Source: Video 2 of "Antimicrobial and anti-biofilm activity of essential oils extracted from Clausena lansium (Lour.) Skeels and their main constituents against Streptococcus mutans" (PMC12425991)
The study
The authors extract essential oils from the leaves, seeds and peels of the plant Clausena lansium and test whether the oils, and their main constituents, affect growth, biofilm formation and virulence gene expression in Streptococcus mutans, a bacterium linked to dental caries.

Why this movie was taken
It is the untreated control in a set of videos of wells given no bacteria (blank) or bacteria with each oil at several concentrations. This well of a 96-well plate holds S. mutans (strain UA159) in BHI broth with 0.1% DMSO and no oil, kept at 37 °C with 5% CO2 in an automated live cell imager (Lionheart FX, 4x). The view is a single greyscale panel of the well; no stain or fluorescent marker is mentioned. The paper states one picture every 30 min for 48 h; the file has 71 frames (about 58 distinct) and no visible clock, so the exact time of each frame is unsure. Scale bar 2000 µm.

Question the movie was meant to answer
Without any oil, does the appearance of the well change over time, and if so when, where and how?

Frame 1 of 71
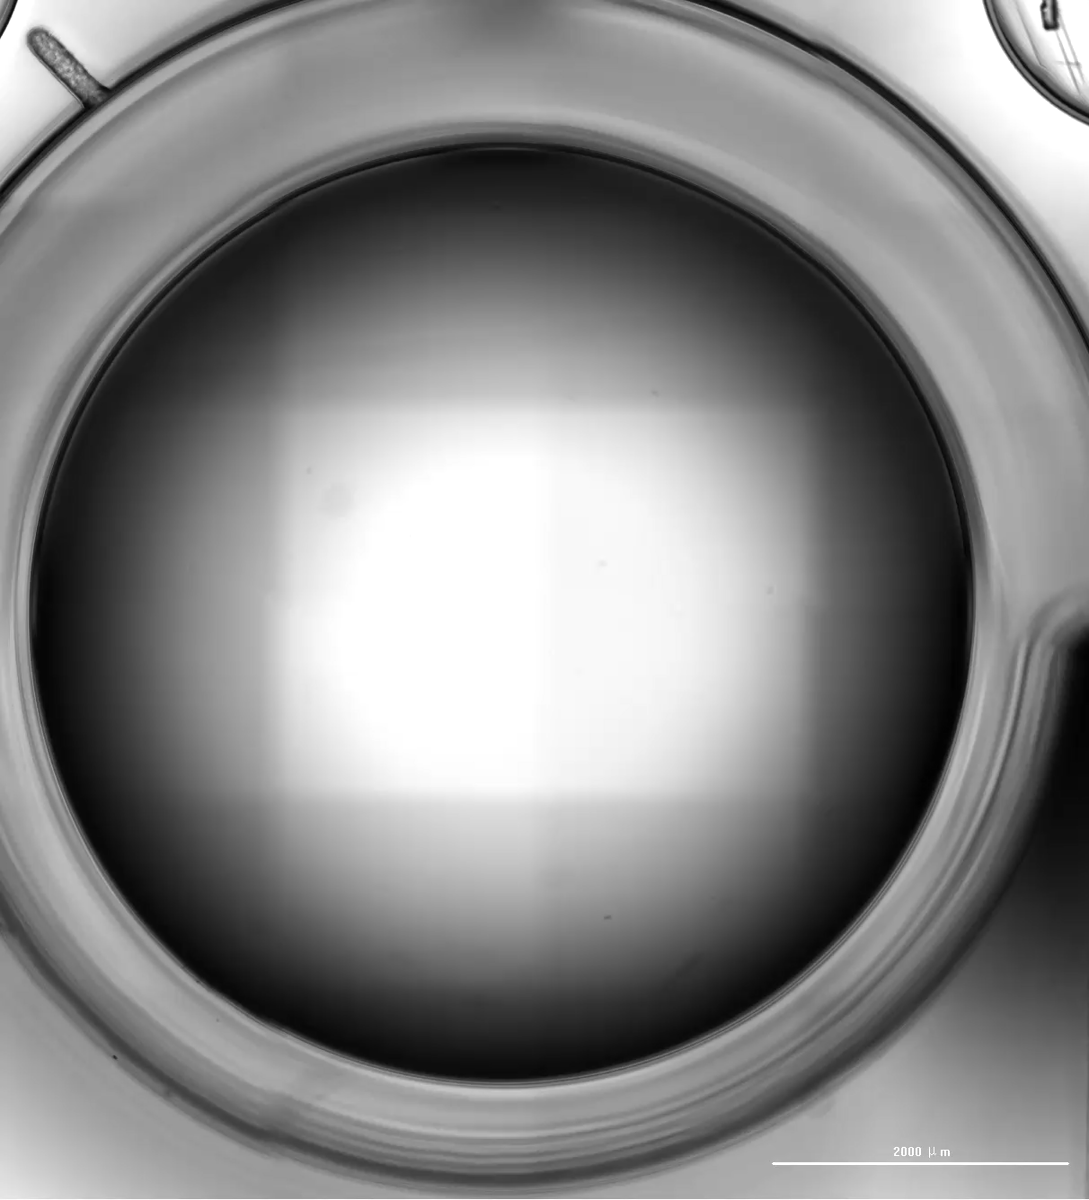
The well holds a young culture of *Streptococcus mutans*, a non-motile, chain-forming coccus that ferments sugars to lactic acid. In BHI it can divide as suspended chains, and it can also attach to the plastic through surface adhesins such as P1 and build a biofilm. With sucrose, its glucosyltransferases spin sticky glucans that bind cells into tough clumps. The background does not mention sucrose, so any biofilm here may rely more on adhesins, released DNA and settling cells. As acid builds up and sugar runs out, growth should slow, although this species tolerates acid well. The experiment asks what the bacteria do with no oil present, which sets the standard for judging inhibition.

The population is still too sparse to register. Light passes freely through the broth, and the well floor carries no film, clumps or texture, only a few isolated specks that could be debris. Single cells, under a micrometre wide, cannot be resolved at 4x, so a clear well means few cells, not none. They are probably in lag phase or early division. The bright centre and dark rim, with their straight-edged steps, come from the meniscus and stitched tiles, so they do not map where bacteria are.

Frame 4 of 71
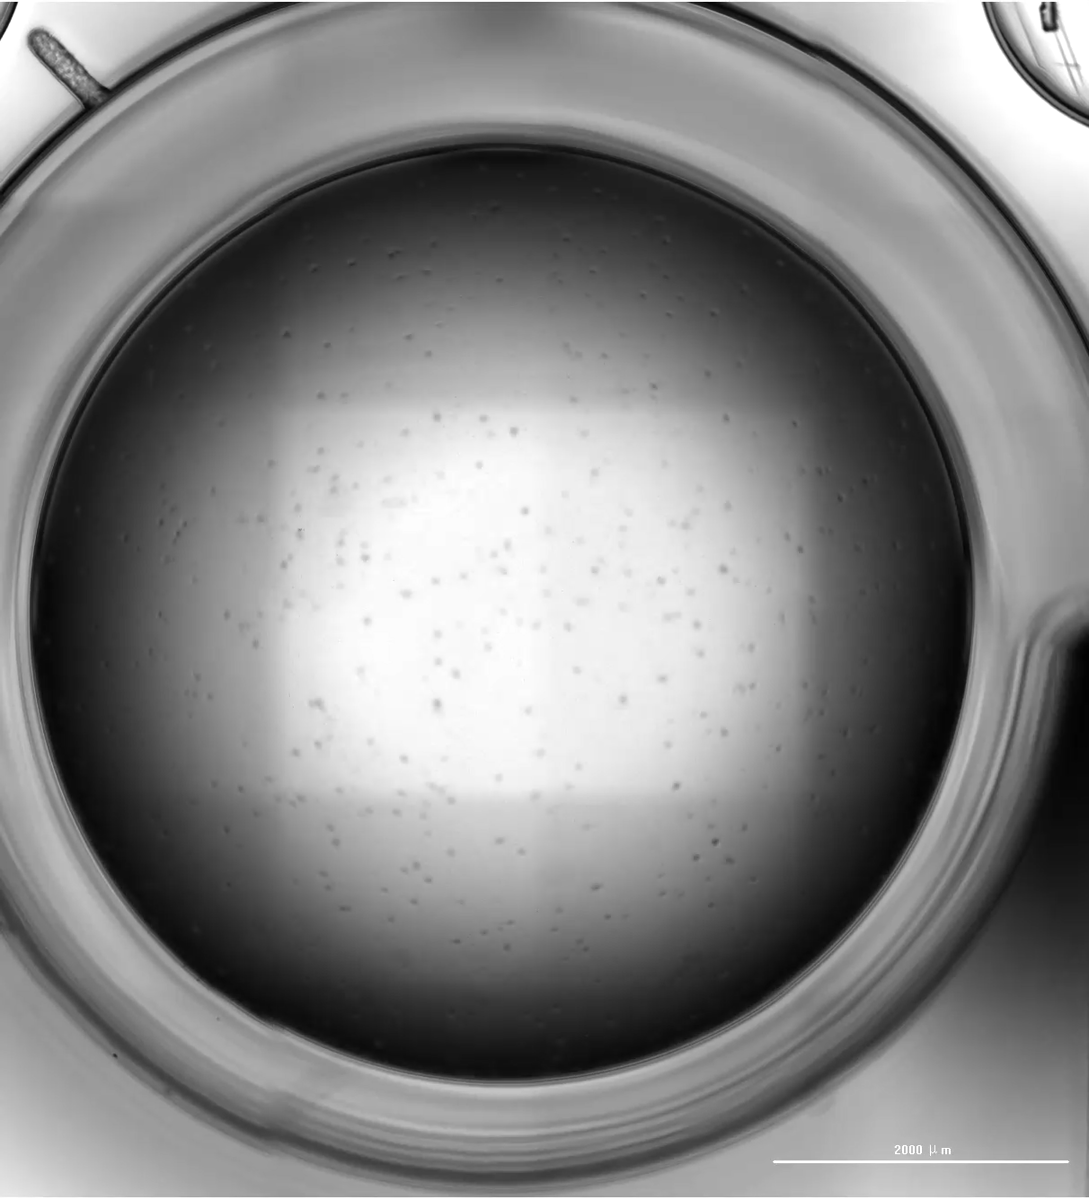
*S. mutans* is now gathering into separate clumps across the well floor. The well was still nearly clear one frame after the last note. Scattered spots then appeared together in the next frame, and by now they are more numerous and many are darker. Most hold their positions over the last two frames, so these clumps rest on or adhere to the plastic rather than drift.

Each spot is roughly 50 µm across, far larger than a cell, so it probably contains many chained cocci. At about 30 min per frame, a single attached cell could not divide into such a clump within one or two frames. More likely, chains that multiplied and tangled in the broth have settled, or small microcolonies have crossed the visibility limit together; a focus shift could sharpen the onset. Continued division and new arrivals would both explain the darkening. The spots have not merged into a film, and a slight dimming at the centre may be early turbidity.

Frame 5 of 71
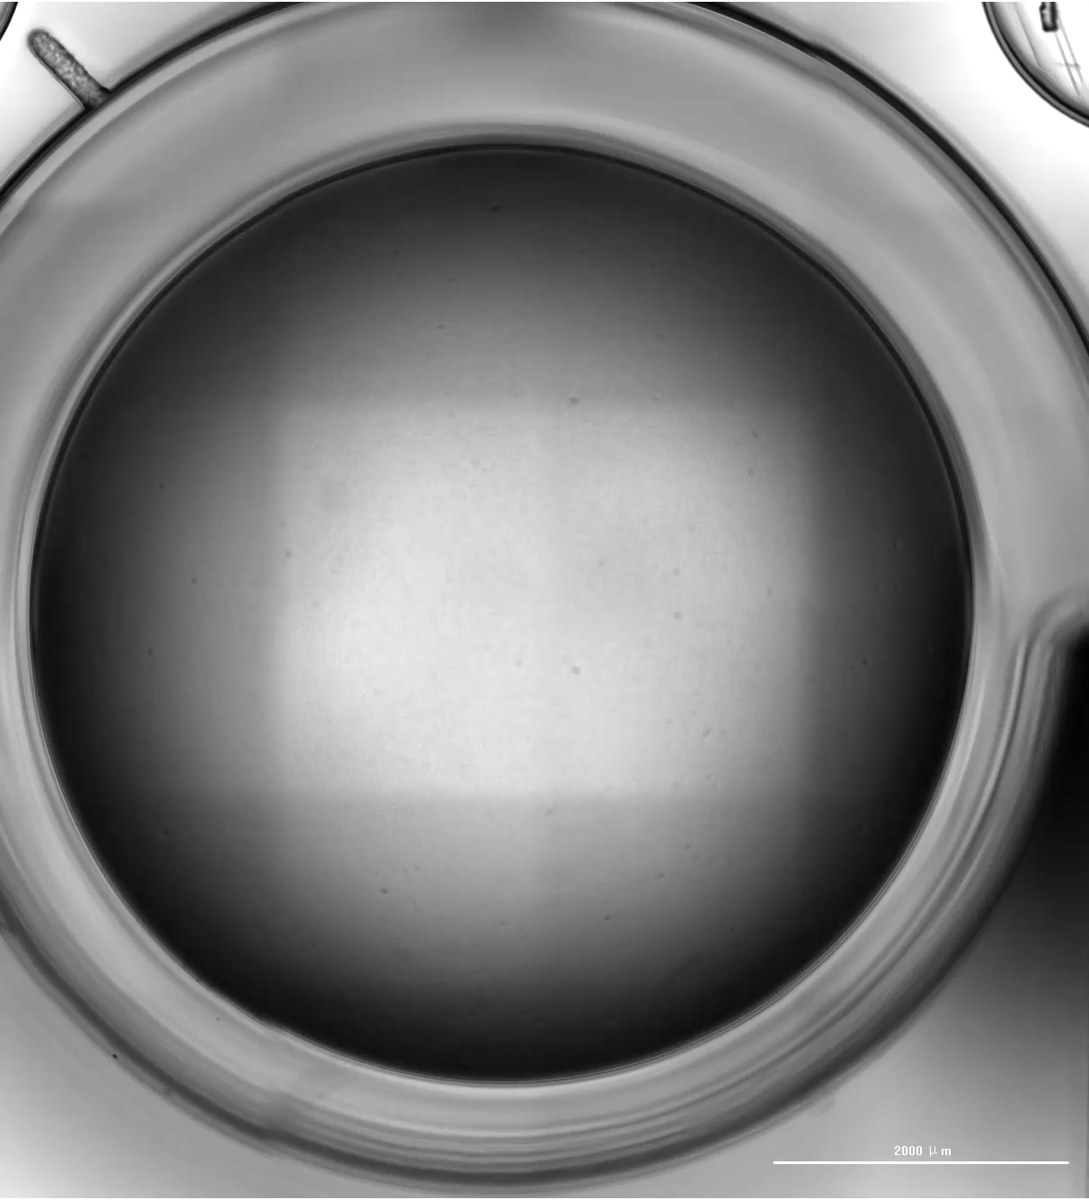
*S. mutans* has probably multiplied enough in suspension to cloud the broth. The bright centre has dimmed by about a tenth and become faintly mottled while the plastic outside the well looks the same, so the extra light loss comes from the well's contents, not the lamp. Chains of cocci scatter light. The clouding looks sudden partly because the centre began at the image's white limit, which hid the first losses; parts of the well outside that limit were already dimming over the two frames before. That gentler start suits exponential growth, for which doublings of about 1.6 to 1.8 h are reported for this strain in this broth (PMC6141683, PMC8264796).

Nearly all of the separate clumps vanished over the same single frame: fewer than one in five still has a spot in its place. My earlier reading of them as settled or attached microcolonies now looks too firm, because an established biofilm should not disappear this quickly. Loose aggregates may have broken up into chains and added to the haze, or been carried off the floor, but the loss was not caught in progress. Lower contrast could hide some, although the well rim stays sharp, and non-bacterial particles remain possible. No continuous film is visible.

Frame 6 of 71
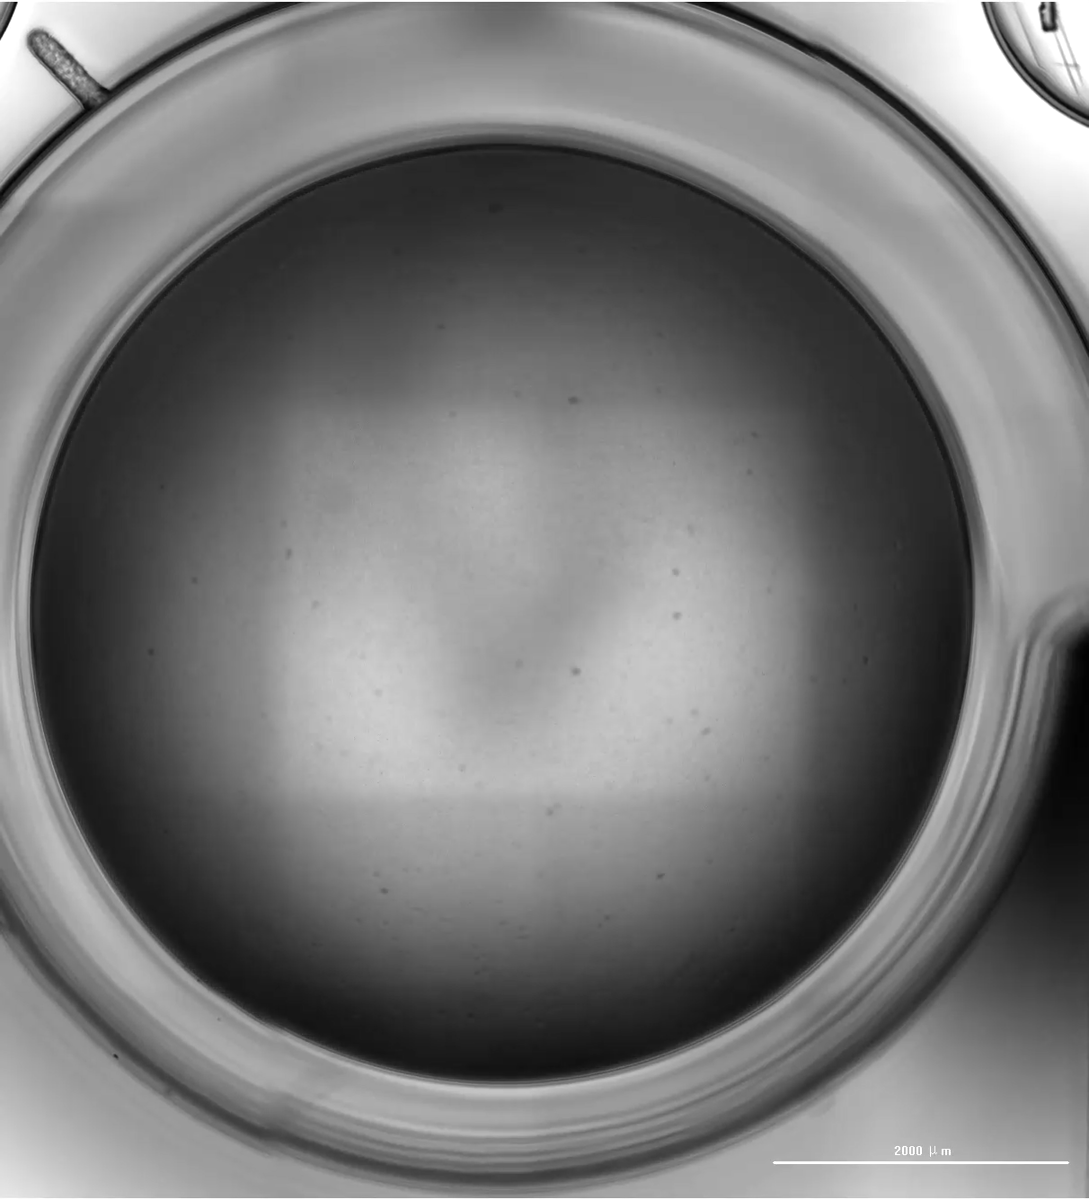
*S. mutans* is probably still multiplying in suspension, and its haze is now uneven. The well centre has lost about a quarter of its light while the plastic outside has not changed, and a soft, V-shaped darker patch now crosses the middle. The darkest part of the rim looks slightly lighter, as expected if dense chains of cocci scatter light sideways into the shade. Because this species cannot swim, the patch probably reflects chains sinking or being carried by slow convection, giving denser and thinner regions of broth. It has no texture or sharp edge, so it is not evidence of biofilm. Condensation on the lid could cast a similar shadow, but the blank well of the same set never shows one, so moving cells are the better guess.

The spots now on the floor are mostly a different set from the many clumps that vanished. Only about one in ten of those clumps still has a spot in its place, so their loss was real and lasting. The survivors, a few dozen, have darkened steadily since they first became visible, with others appearing beside them, while the focus of the surrounding plastic holds. They are probably attached microcolonies beginning to grow, or particles collecting newly settled chains.

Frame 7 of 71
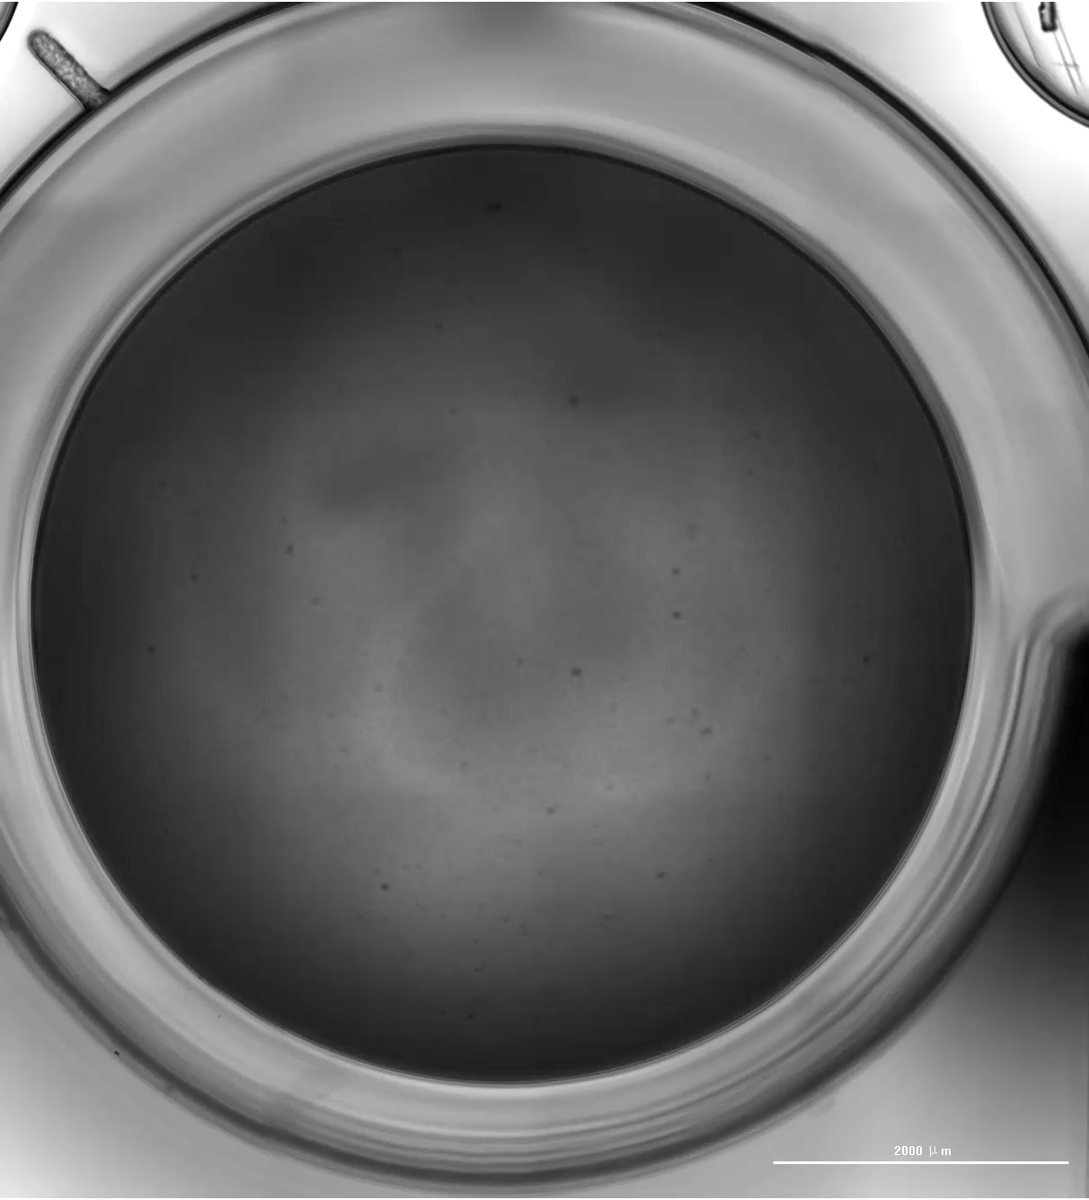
*S. mutans* is probably in exponential growth in the broth, and the well loses about two-fifths of its central light in this one frame, against a quarter in the frame before. The plastic outside is unchanged. Each doubling adds as many scattering cells as all earlier ones together, so steady division can look like clouding that accelerates. Yet the well's total loss since the start roughly doubles here, whereas the reported doubling time of 1.6 to 1.8 h (PMC6141683, PMC8264796) should add only about a fifth to a third in a frame. Cells gathering into denser regions, or light scattered out of the lens's view, must therefore contribute too. The meniscus glare and tile steps have largely washed out, as expected if dense chains now scatter the light.

The V-shaped patch has given way to a ring-like cloud with a darker area beside it. Such rearrangement fits suspended chains that sink or drift, and argues against a fixed film.

The larger floor spots stay in place and broaden, from about 47 to 57 µm, blocking roughly a third more light in all. Growing microcolonies, or chains settling around them, would both do this, although most new biomass still appears to be in suspension.

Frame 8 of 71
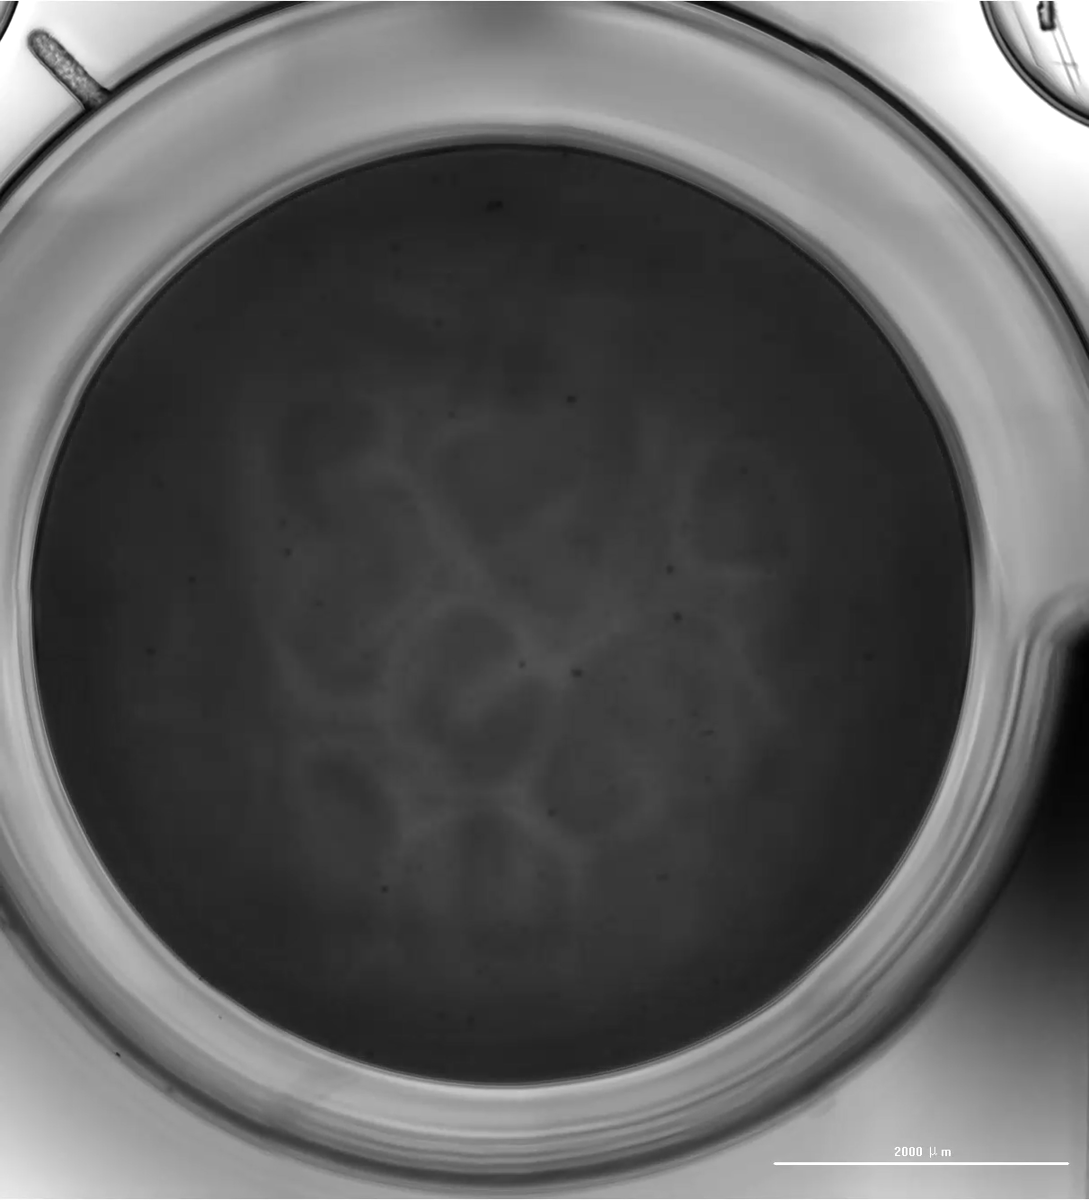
*S. mutans* is probably multiplying in broth that has begun to turn over in slow convection cells. The well centre has lost over a third of its remaining light while the plastic outside is unchanged, and the ring-like cloud has given way to pale, soft-edged lines around darker compartments, many roughly a millimetre across.

The network is unlikely to be biofilm: several floor spots keep their places and stay fairly sharp while the lines are blurred, so it probably lies above the floor. Two explanations fit. Slow convection could sort suspended chains into denser and thinner zones. These cocci cannot swim, so they cannot drive swimming bioconvection, but non-swimming microbes can stir their medium: in yeast clusters, using up sugar and releasing products sets up density gradients that drive flow (PMC12180493), and sinking chains could add weight. Alternatively, water droplets on the lid could act as lenses, leaving bright seams between them. The blank well of the same set stays bright and free of any such pattern, so I favour convection, though a droplet over this one well cannot be excluded and no flow is seen directly.

The floor spots keep broadening in place, to about 67 µm, as growing microcolonies or spots collecting settled chains would.

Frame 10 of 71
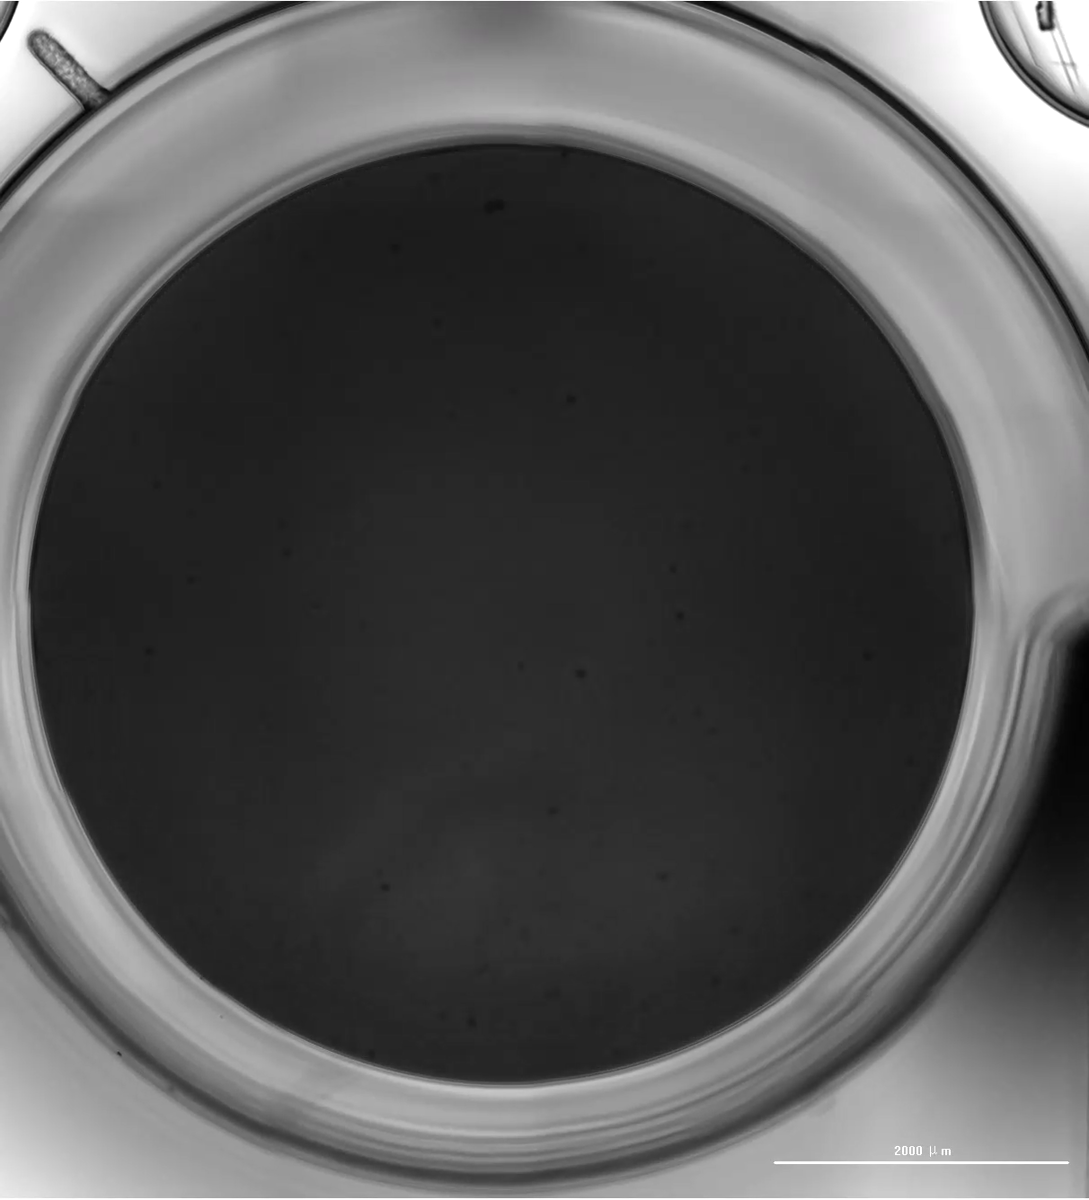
*Streptococcus mutans* has probably made the broth dense enough to act as a diffuser. The pale network vanished within one frame, leaving a soft central glow, and by the next frame the well was darker and nearly even, with only a faint band left in the lower part, while the plastic outside stayed the same. Such rapid loss confirms that the network was not biofilm. If convection cells made it, mixing of their denser and thinner zones would erase it; chains scattering light throughout the broth would also blur any pattern cast from above.

The dimming is uneven: the centre loses only a tenth of its light as the network disappears, then more than a quarter in the next frame. Steady division alone would not produce that pause, so the darkness is not a direct count of cells.

The larger floor spots hold their places and stay dark against the haze, probably because they lie below most of the scattering broth. They are slightly broader than two frames ago, about 73 µm, but do not join. No spreading film is visible, although a thin, even one could be hidden.

